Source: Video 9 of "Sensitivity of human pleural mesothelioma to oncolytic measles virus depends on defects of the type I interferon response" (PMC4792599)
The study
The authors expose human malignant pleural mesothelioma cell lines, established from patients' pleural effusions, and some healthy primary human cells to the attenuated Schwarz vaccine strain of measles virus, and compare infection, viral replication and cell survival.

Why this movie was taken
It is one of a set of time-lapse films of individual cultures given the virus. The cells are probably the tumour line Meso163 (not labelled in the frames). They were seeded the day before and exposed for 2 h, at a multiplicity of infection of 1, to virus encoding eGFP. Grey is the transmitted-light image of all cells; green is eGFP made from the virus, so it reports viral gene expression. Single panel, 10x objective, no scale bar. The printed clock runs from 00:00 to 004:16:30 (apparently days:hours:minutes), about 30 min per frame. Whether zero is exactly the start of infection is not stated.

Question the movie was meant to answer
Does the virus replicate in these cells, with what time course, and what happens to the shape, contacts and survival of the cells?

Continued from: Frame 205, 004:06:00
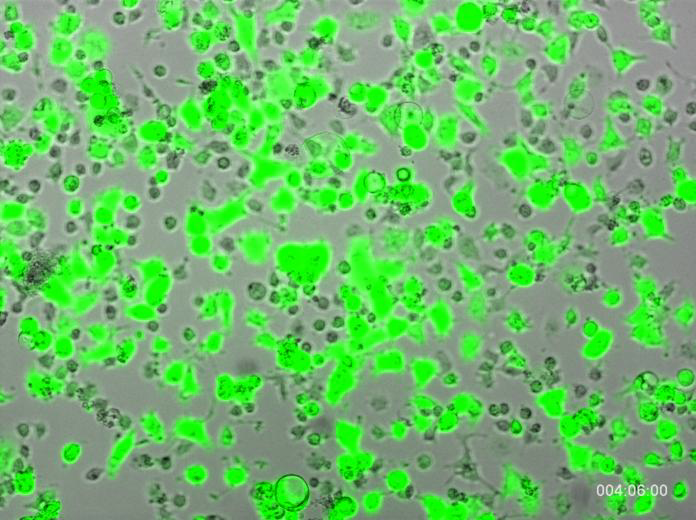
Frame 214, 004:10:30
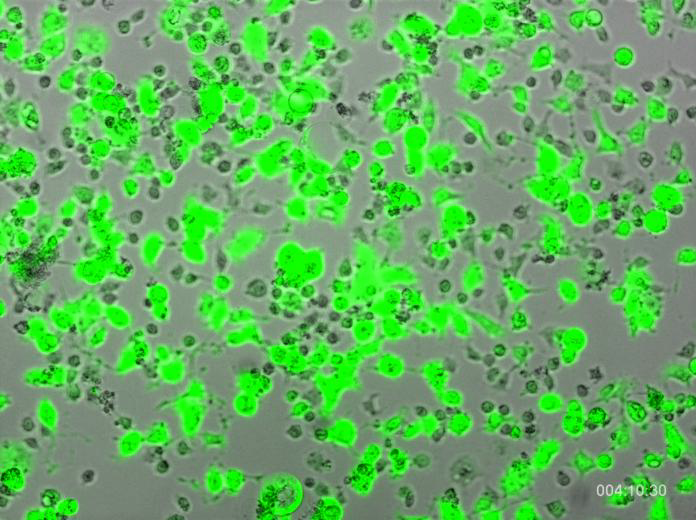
Infected cells keep failing one by one, but some still have working adhesion and cytoskeleton. In the left island, a long positive cell shrinks to an oval by 103 h, then to a small, two-lobed body with dark debris at one end by 106.5 h. It stays bright and smooth, so this is retraction that may or may not lead to death. A positive beside the dark debris there becomes speckled by 104 h, probably as it breaks up. Just above the shrinking cell, a rounded positive instead spreads into a triangle by 104–105 h and narrows again by 106 h, so rounding still is not proof of death.

The taut bottom sphere widens and pales until 105 h. Over the next hour its contents rearrange inside an outline that stays round: the pale interior is replaced by bright eGFP curving around a smaller vacuole. A large vacuole probably collapsed or burst inward while the outer membrane held. The upper-central balloon becomes round again by 105 h, then fades by 106.5 h.

The large central pair regains a deep notch, but eGFP still fills the neck between its lobes and no cleft returns. That leaves local fusion open, with saturation still limiting what can be seen.

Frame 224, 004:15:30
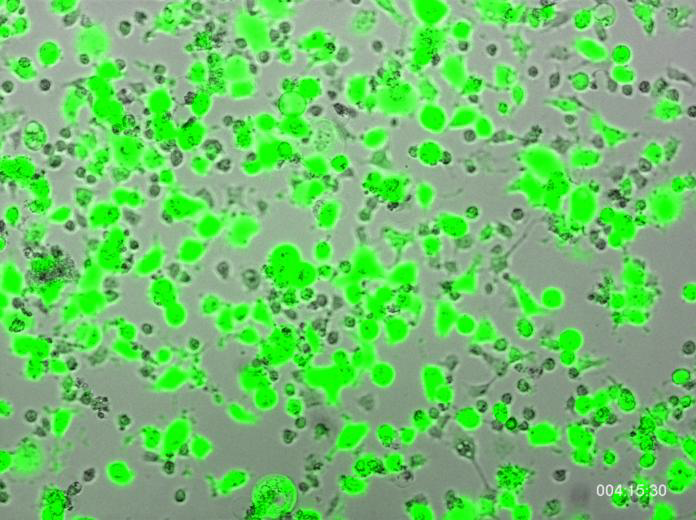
Late infection still combines failing cells with cells that can round up and spread again. In the lower-left island, a stretched positive cell contracts into a bright, rounded body by about 107.5 h and is elongated again by 111.5 h, so its cytoskeleton and adhesion still work. In the left island, the two-lobed cell that had shrunk by 106.5 h is joined by a rounded neighbour at 108.5 h. They share one outline at about 109–110 h, then show two lobes from 110.5 h. This again makes a short-lived shared outline weak evidence of fusion. The large central pair stays lobed, with its neck still full of eGFP.

Elsewhere, damage deepens. A broad positive body at the far right shrinks into granular, lobed clumps, probably a dying cluster. The taut bottom sphere stays round, its eGFP surrounding a large vacuole until about 110.5 h and looking granular by 111.5 h, so its outer membrane has probably not ruptured. The upper-central balloon shrinks to a faint, granular sphere.

In the lower right-centre, a flat, vacuolated cell with little eGFP arches between two thin arms by 109 h, then retracts by 111.5 h, trailing a thin process; restricted infection or stress from dying neighbours could explain this.

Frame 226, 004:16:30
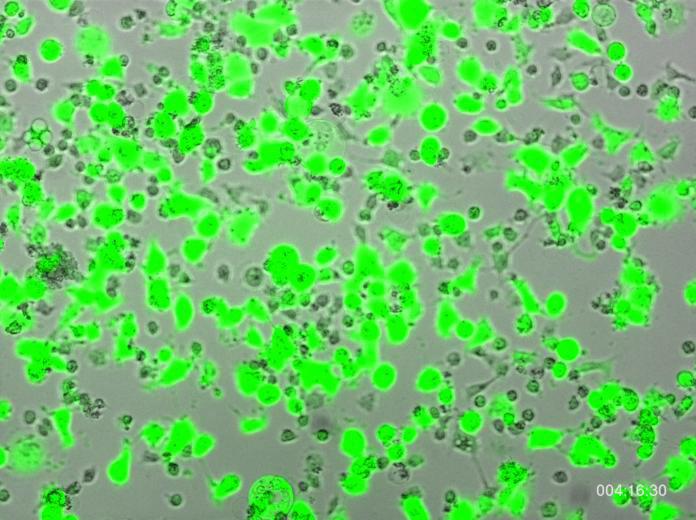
Infected cells end the film with virus-driven damage and working cell mechanics side by side. In the left-centre, the two-lobed positive body that shared one outline at 109–110 h stays joined until 112 h, then parts into two separate cells by 112.5 h, one of them elongating. They had therefore adhered, or briefly overlapped, rather than fused. A neighbour just above them changes from a slanted oval to a spindle within the hour, so its cytoskeleton still works.

At the far upper left, a cell that has been many-chambered for hours rounds out within 30 min into several clear bubbles around a small eGFP-bearing core. Vacuoles or detached membrane probably pushed the cytoplasm inward, a change it is unlikely to survive.

The large central pair stays lobed with no cleft, unlike the pair that parted, and the bottom sphere still holds its vacuole. Most of the culture thus expresses viral genes by 4.5 days, but death is staggered and extensive syncytia are absent. Without an uninfected control in view, the virus's exact share of that death remains unproven.

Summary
Measles virus probably enters these mesothelioma cells through CD46, which mesothelioma lines carry at raised levels [PMC5609906], and copies its RNA genome in the cytoplasm, making eGFP alongside viral proteins. No eGFP is detectable at 0 h while the cells crawl in loose islands. Viral expression first becomes visible at 10.5 h in single cells, and the first two positives still divide, each leaving two positive daughters. It reaches a few dozen cells by 29 h, then mainly brightens to 37 h. From about 46 h, dim new positives multiply around older ones, and by 60.5 h positives occupy every island and about half of the cell-covered area, as a second round of infection would produce.

The culture keeps crowding into the third day, then stops filling from about 78 h. The first infected cell swells and suddenly shrinks by 34.5 h. Later, many heavily infected cells round, vacuolate, balloon or contract into blebbed bodies. The original giant cell collapses between 64 and 65 h and loses most of its eGFP when a bubble on it disappears at 76.5 h. Compact bodies and debris become prominent by 112.5 h. Many touching positives later separate, so contact often means adhesion rather than fusion. At the end, most large cells are positive, but many small, dark cells show little eGFP.

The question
Partly answered. Viral gene expression is clear: absent at 0 h, visible from 10.5 h, widespread by 60.5 h and dominant by 96–112.5 h. Brightening and late positives near older ones strongly suggest replication and spread, but eGFP does not measure infectious progeny, and slow primary infection or the division seen here adds positives.

Shape changes are clear too: compare spread cells at 0 h with ballooned cells at 60.5 and 78 h and compact, fragmented ones at 112.5 h. Contacts are often reversible. One large central pair has no visible cleft from 94.5 h to the end, so local fusion is possible there, but near-saturated eGFP prevents proof. No broad syncytium forms, whereas another film of the set (file s008, culture not identified) shows wide, continuous eGFP-positive sheets by about 39 h. Some infected cells die, and others still move at the end. Without a matched uninfected control or death marker, virus-specific killing cannot be quantified.

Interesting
1. Damaged cells repeatedly swell and abruptly shrink while keeping eGFP. The upper-central balloon does so from 51 to 107 h, shrinking by 67 h and again at 76 h, and its first paling brings no fall in summed eGFP, so dilution explains it better than leakage. Vacuole collapse or failing volume control could drive the cycles. The cycling is clear, the cause uncertain. Test with membrane and endolysosomal dyes, propidium iodide, and ion-channel or caspase inhibitors.

2. Many bright cells become much larger than their neighbours without broad syncytia. Small fusions, failed division or flattening are possible. Fusion rises steeply above a threshold of CD46 density in other tumour cells [PMC5609906], so these cells may lie below it. I am moderately sure of the enlargement, because glare exaggerates it. Test by mixing cells with two nuclear labels, counting nuclei, measuring CD46 and blocking F with a fusion-inhibitory peptide.

3. Small, dark cells with little eGFP persist among bright ones to 112.5 h. They may be dead, low in CD46, or protected by interferon. Their presence is clear, but their state is unknown. Test with viability dye, CD46 staining, viral RNA detection and JAK inhibition.

